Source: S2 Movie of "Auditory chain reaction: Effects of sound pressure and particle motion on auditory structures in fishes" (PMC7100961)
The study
The authors place freshly euthanised fish in a water-filled tube-like tank with a shaker at each end and use synchrotron X-ray phase contrast imaging to film otoliths and swim bladder during a tone. They compare two species with different swim bladder-inner ear connections.

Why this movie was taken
It compares two sound conditions in Etroplus canarensis, a cichlid, in lateral view (x rostrocaudal, y dorsoventral; swim bladder to the right of the otoliths). Left panel: shakers in phase (0°), meant to maximise sound pressure at the tank centre. Right panel: out of phase (180°), meant to maximise particle motion along the rostrocaudal axis. Greyscale X-ray radiographs, no stain; labels mark left and right utricular otoliths, saccular otoliths, anterior swim bladder extensions and pharyngeal teeth. The tone is 200 Hz, filmed at 198 fps, so one 5 ms cycle is sampled over about 100 frames and any motion looks slowed. Short silent periods precede and follow the tone. Pixel size 3.67 µm; no clock or scale bar; sound level not stated.

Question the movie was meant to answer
Which structures, if any, move during the tone, in which direction and how much, and do the two panels differ?

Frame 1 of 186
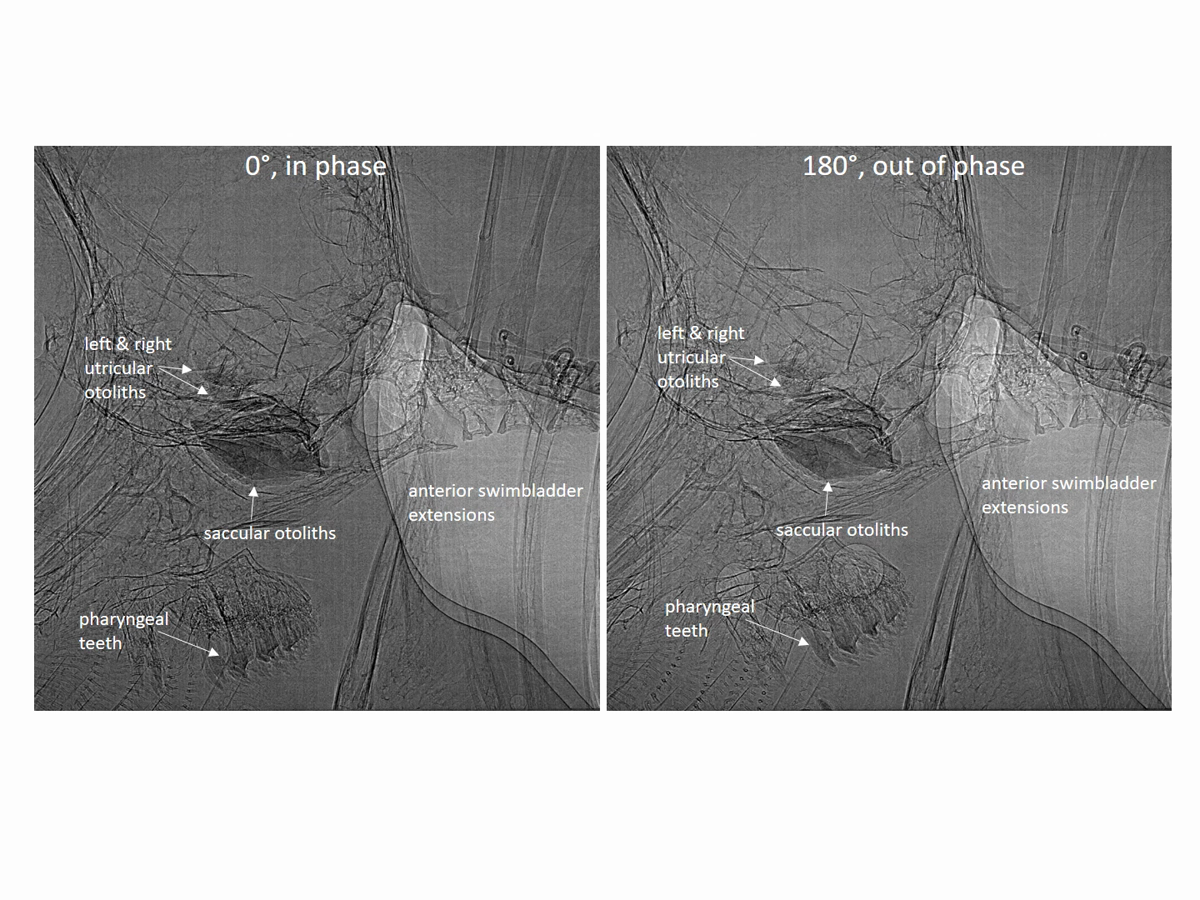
The hearing apparatus of this cichlid couples dense ear stones to a gas-filled chamber, and here it appears at its resting position, before any response to the tone can be judged. The saccular otoliths, calcium carbonate bodies, absorb X-rays strongly and sit behind and below the smaller, fainter utricular otoliths. The swim bladder transmits more X-rays because it holds gas, and its anterior extensions taper forward and upward toward the back of the skull. In the related *Etroplus maculatus*, each extension reaches the ear twice: a gas-filled part is attached to thin bone over the lagena, and a tissue pad approaches the semicircular canals and a recess behind the utricle (PMC3720219). *E. canarensis* is probably similar.

In a living fish, particle motion carries soft tissue along with the water while the denser otolith lags, bending hair bundles beneath it. Sound pressure instead makes the gas pulsate, and the extensions can pass that motion to the ear. The in-phase condition is meant to favour this second route, the out-of-phase condition direct rostrocaudal shaking. Because the fish is dead, only passive mechanics are tested; hair cells are not resolved.

Edges are sharp and the bladder wall is smooth in both panels, consistent with the silent period, though one frame cannot prove stillness. Two rounded outlines, one over the pharyngeal teeth and one in front of them, appear only out of phase and are probably gas bubbles, which could themselves respond to pressure.

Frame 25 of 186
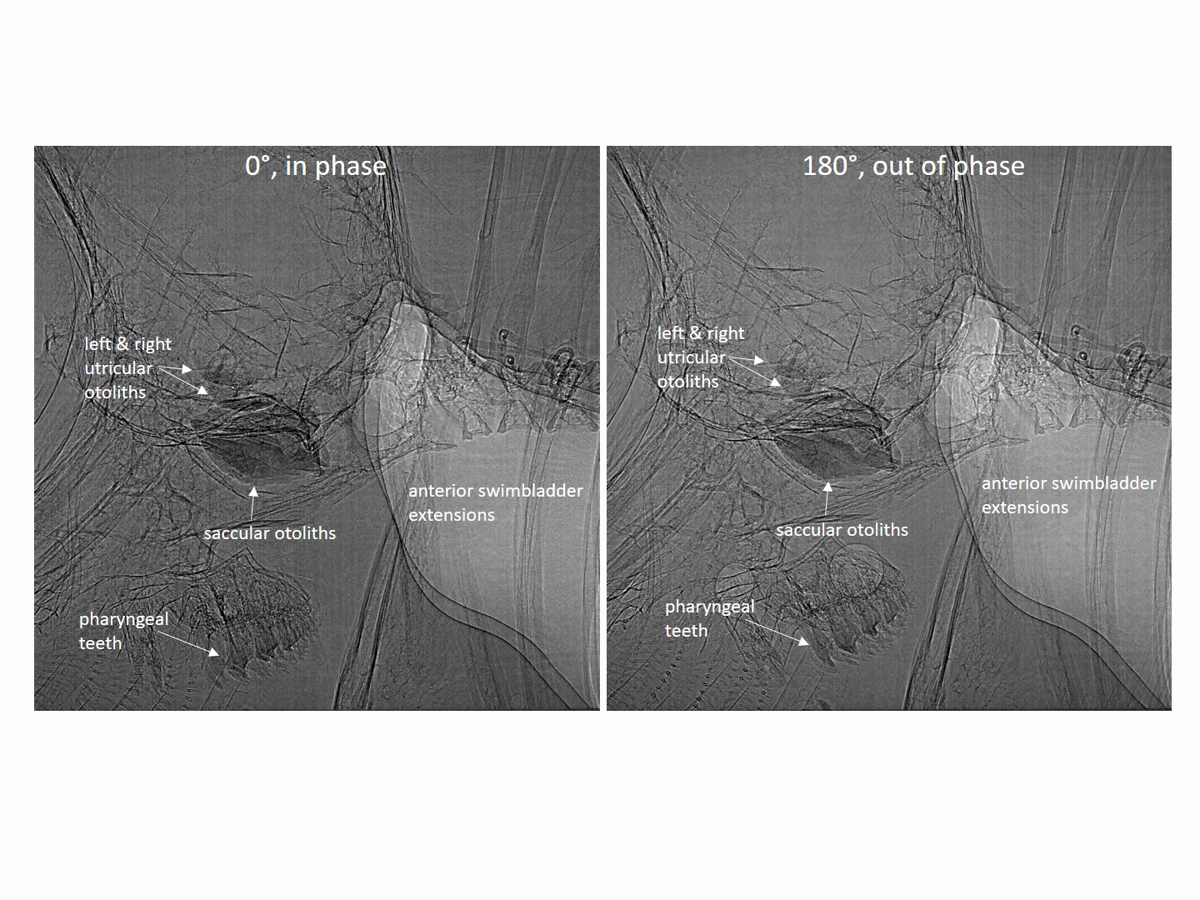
The tone has begun, and the two sound conditions drive the fish in different ways. Both panels hold still at first. Out of phase, movement starts near frame 8: the otoliths, skull and bladder swing together along the rostrocaudal axis, first toward the snout and then back. That is what direct particle motion should do, carrying the whole head with the water.

In phase, movement starts near frame 13 and is mainly dorsoventral. The ventral wall of the swim bladder makes the largest excursion, first up into the gas and then back down, while the skull and vertebrae move much less. A gas space that is alternately squeezed and released would move its wall in this way, so the bladder is probably pulsating with the sound pressure.

One apparent cycle takes only about 15 frames, so the movie shows roughly one in six or seven of the recorded images and the first cycle is already passing. The displacements are small, a few thousandths of a head length, and are easily missed by comparing single frames. Out of phase, the rounded outlines by the pharyngeal teeth neither appear nor grow; they are carried along with the jaw.

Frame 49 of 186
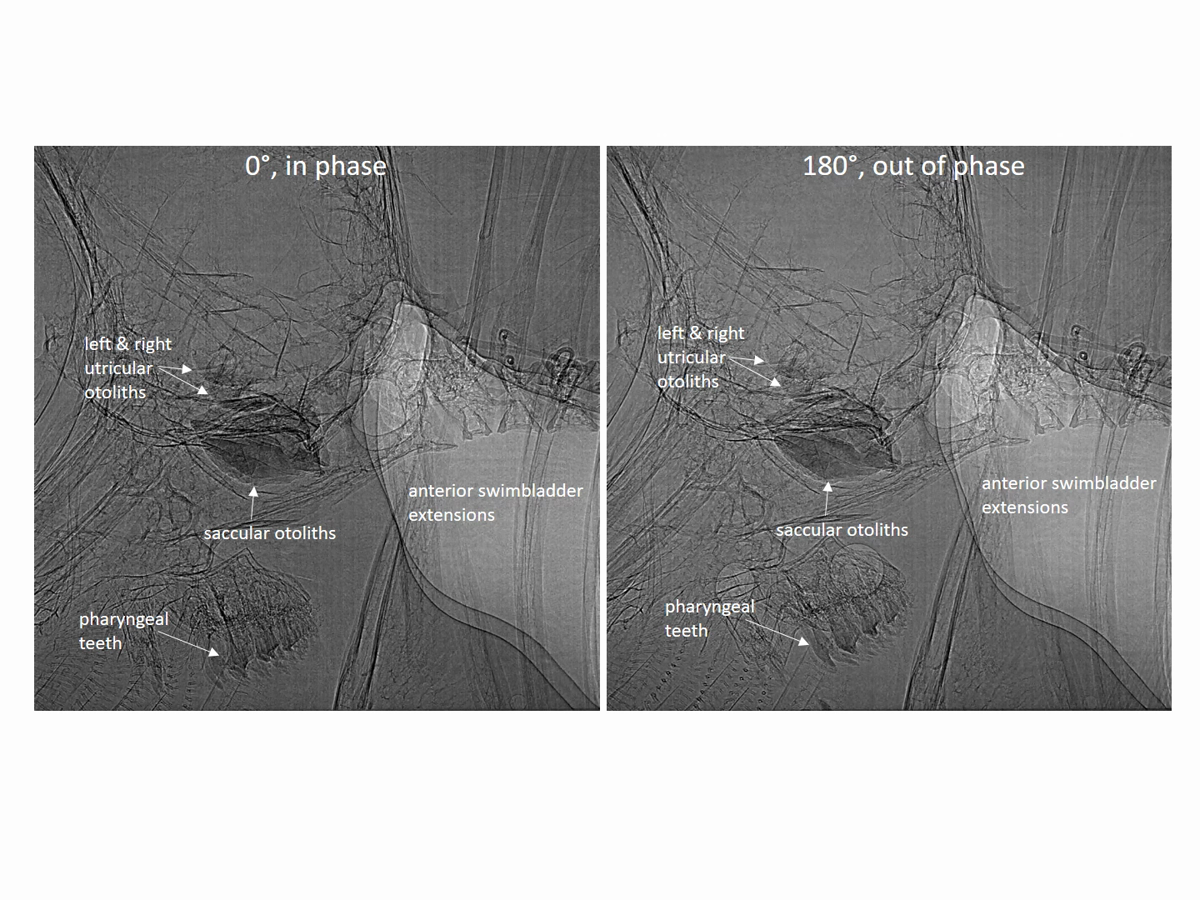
The swim bladder now pulses steadily in phase, and its motion reaches the back of the skull. As the skull and vertebrae move ventrally, the bladder's ventral wall moves dorsally, so the tissue closes in on the gas from both sides and then opens again. That opposition is what a pressure-driven change in gas volume would produce, and simple shaking of the whole fish would not.

The lower, rounded front of the extensions swings rostrocaudally about three times as far as the skull moves, roughly 16 µm against 5 to 6 µm peak to peak if the panels show the full detector width. It moves forward, toward the ear, while the ventral wall moves inward. The bladder therefore does not simply swell equally in all directions; the extensions may be pushed forward when the main chamber is squeezed.

Out of phase, the same extension outline travels only with the skull, by about 5 µm along the rostrocaudal axis, and the ventral wall does not pulse. The bladder's own motion is thus largely confined to the condition meant to maximise pressure.

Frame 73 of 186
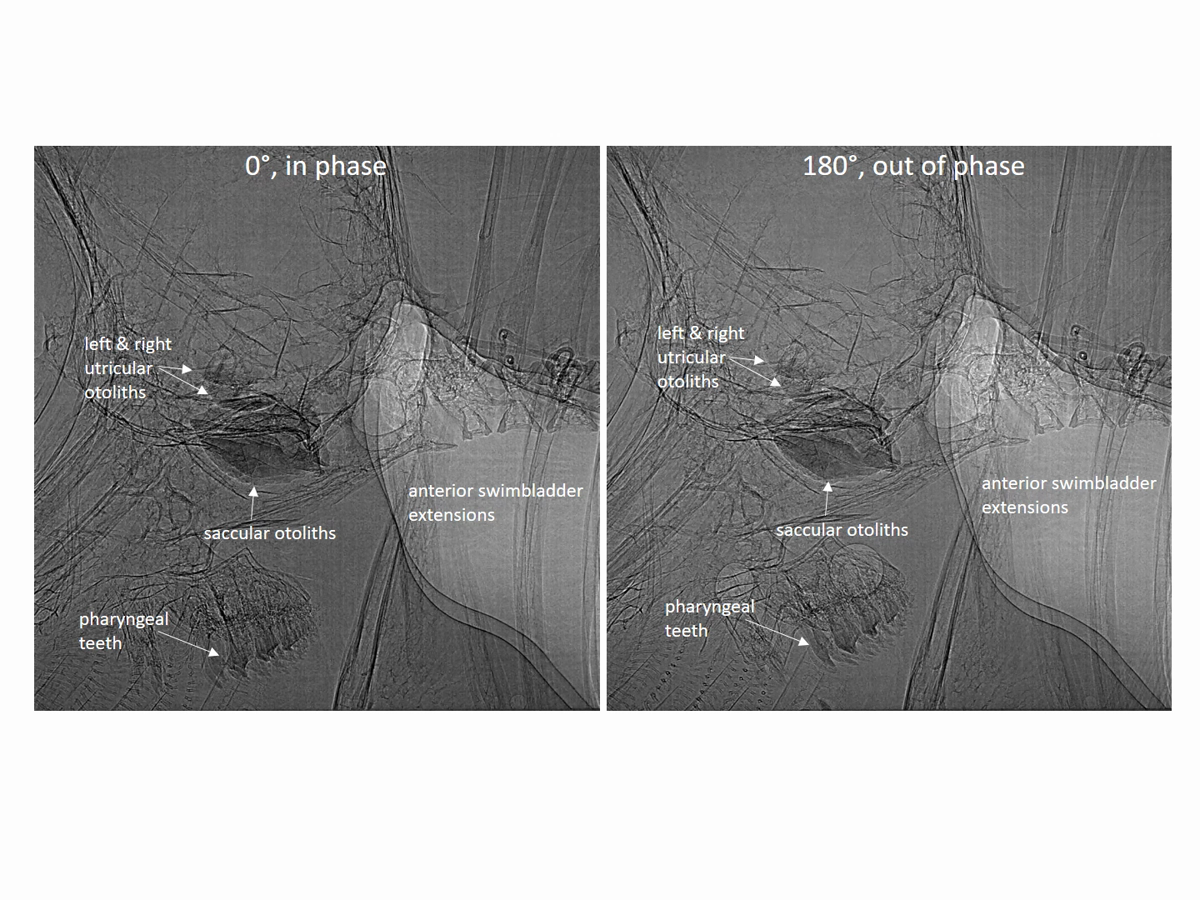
The utricular otoliths move separately from the skull in phase. They swing obliquely, backward and down, then forward and up, by roughly 9 µm relative to the overlying skull if the panels show the full detector width. They go backward at about the time the extension fronts come forward, so the two approach and part once per apparent cycle. In *Etroplus maculatus* a tissue pad of the extension lies close to a recess just behind the utricle (PMC3720219), which would give bladder motion a route to this part of the ear; whether that route drives the swing here is a guess.

Out of phase, the utricular otoliths move almost straight along the rostrocaudal axis with the skull, exceeding it by only about 1 to 2 µm, close to the limit of what can be resolved. Both panels keep a steady size of motion from cycle to cycle, as expected of passive structures driven by a constant tone.

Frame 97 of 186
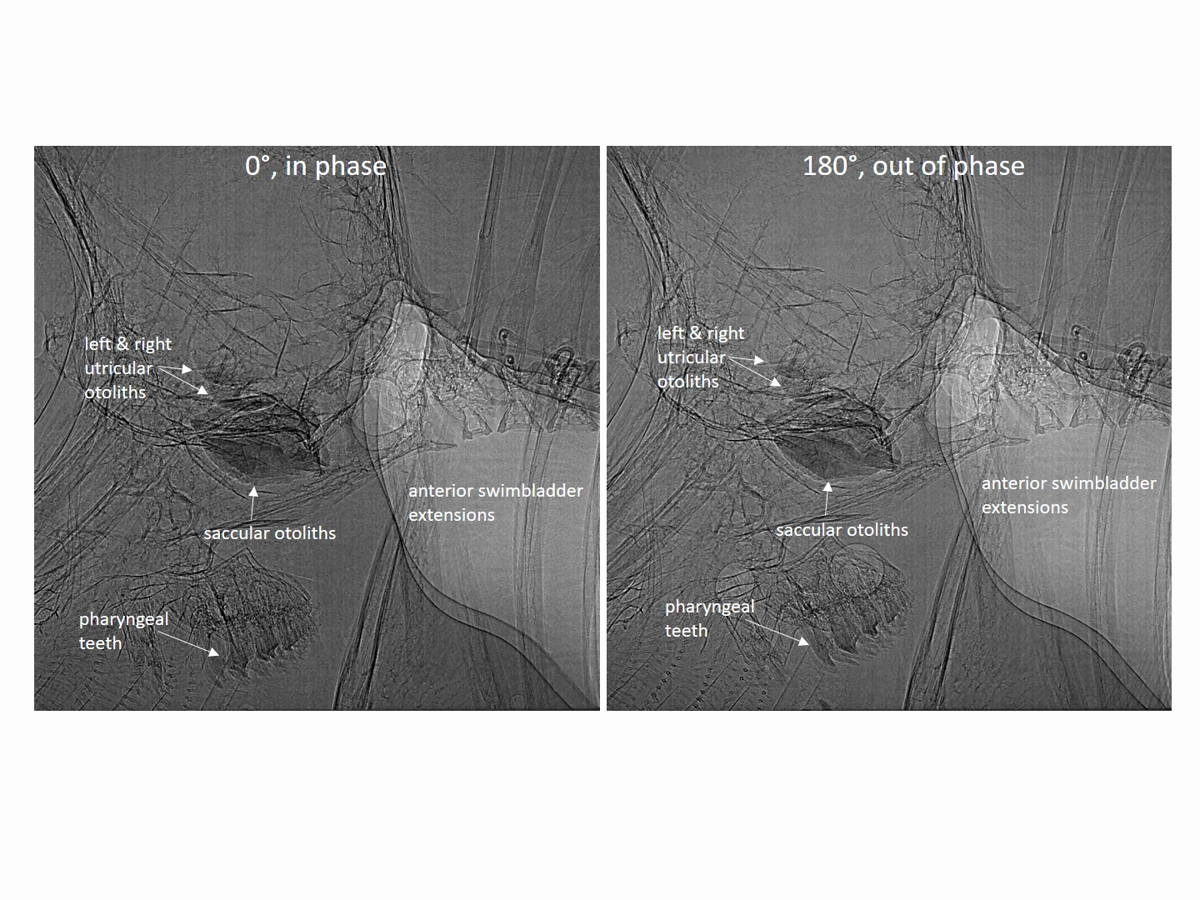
Both sound conditions continue to drive the fish, in two clearly different patterns. Out of phase, the head behaves almost as one block: saccular otoliths, skull, extensions, vertebrae and pharyngeal jaw all travel about the same distance, near 5 µm, along the rostrocaudal axis and nearly in step, with almost no dorsoventral component. This fits particle motion carrying the fish with the water. A lag of the denser saccular otoliths behind the skull is too small to separate here, presumably because soft attachments still pull them along at this frequency.

In phase, the parts move by different amounts and in different directions. The bladder's ventral wall and the extension fronts move most, the utricular otoliths less, and the skull and saccular otoliths least. That gradient from gas to bone is what would be expected if the bladder is the source of the movement.

About five and a half apparent cycles of tone have now passed in each condition with no sign of weakening.

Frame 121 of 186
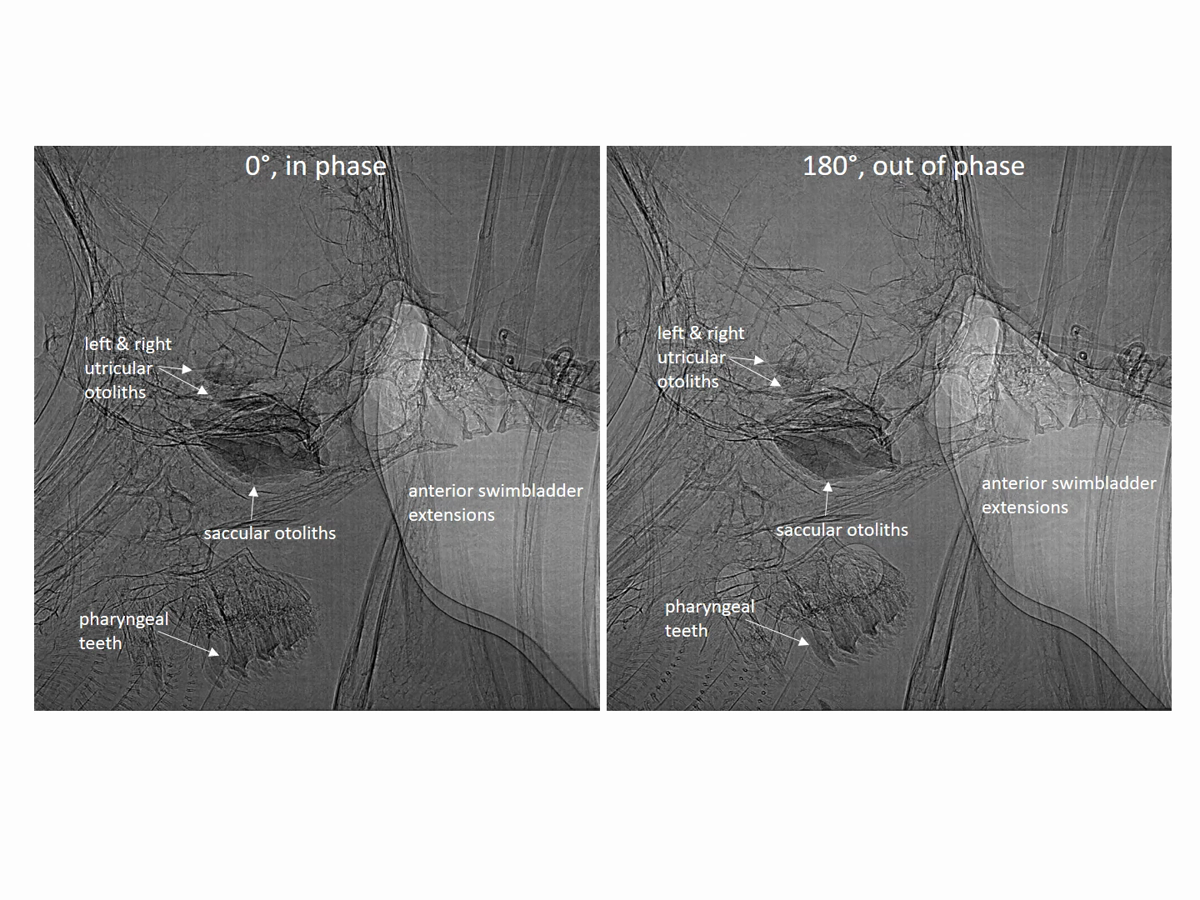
Under the in-phase tone the whole fish has also crept upward, on top of its vibration. Skull, otoliths, vertebrae and bladder are all displaced dorsally by roughly 10 µm compared with the silent start, and the creep has slowed with each cycle. Because bones and soft parts share it, it is probably the body shifting in its mount or rising under a steady force from the sound field, and not a response of the ear.

The vibration itself is unchanged. The bladder's ventral wall and the extension fronts still pulse, and the utricular otoliths still swing obliquely against the skull. Out of phase there is no comparable dorsal creep, only a small forward offset that appeared when the tone began, and the rostrocaudal swing of the head goes on at the same size.

The rounded outlines by the pharyngeal teeth keep the same size and contrast, so the probable bubbles show no pulsation of their own. That fits a condition meant to keep pressure low, although a very small pulsation could be missed.

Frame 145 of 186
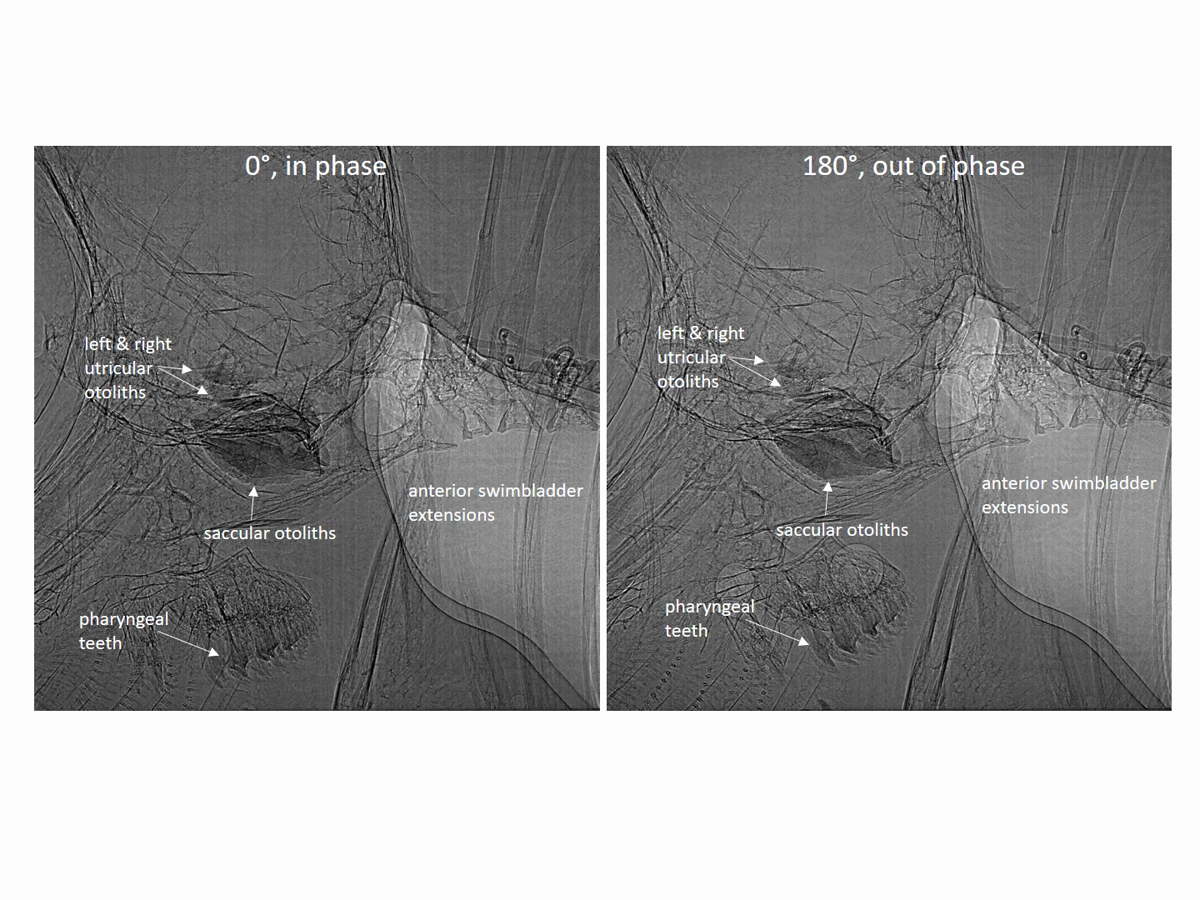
The saccular otoliths do not follow the bone around them exactly in phase. The bone just above rises and falls by about 5 to 6 µm, whereas the saccular otoliths move about 4 to 5 µm and reach their turning points roughly a tenth of an apparent cycle later. The difference amounts to a few micrometres of sliding between stone and skull. In a living fish, relative motion of this kind would bend hair bundles, though the sensory epithelium itself is not resolved. Overlap of left and right otoliths with bone in this view makes the size approximate.

Out of phase, the saccular otoliths travel about as far in total, near 5 µm, but together with the skull, so there is far less relative motion. Total movement is therefore a poor guide to stimulation: the pressure condition produces more movement within the ear, the particle-motion condition mainly movement of the ear with the head.

Both patterns have kept their direction and size for more than eight apparent cycles.

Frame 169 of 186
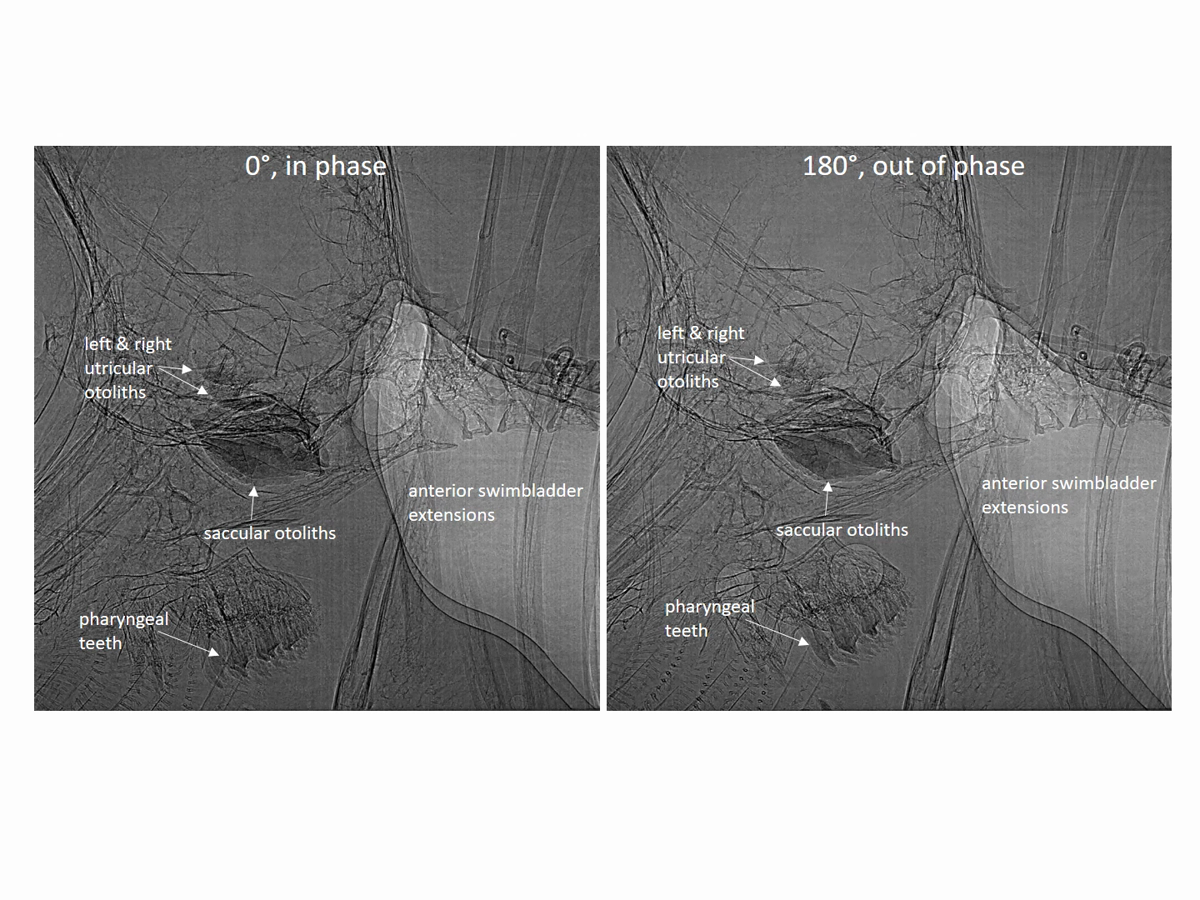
The tone ends and the fish comes to rest almost at once. Out of phase, the rostrocaudal swing stops near frame 159; in phase, the bladder's ventral wall, the extensions and the otoliths stop near frame 165. Each condition has run for just under ten apparent cycles, which corresponds to about 5 s of tone and about a thousand real vibrations. The abrupt stop shows that the movement was driven by the sound and strongly damped, as expected of tissue in water.

The structures do not all return to where they began. In phase, the fish stays displaced dorsally by roughly 10 to 15 µm, so the slow creep was a lasting shift of the body. The saccular otoliths appear to settle back ventrally by a few micrometres while the skull does not, which suggests the tone held them slightly raised; this is tentative, because parts of the overlapping otoliths disagree. Out of phase, the head rests about 3 µm forward of its starting position.

In other fishes the in-phase condition also makes the bladder wall oscillate and, through the Weberian ossicles, rotates the saccular otoliths (PMC8778803). This cichlid lacks those ossicles, but the movement of its extensions points to a comparable pressure route.

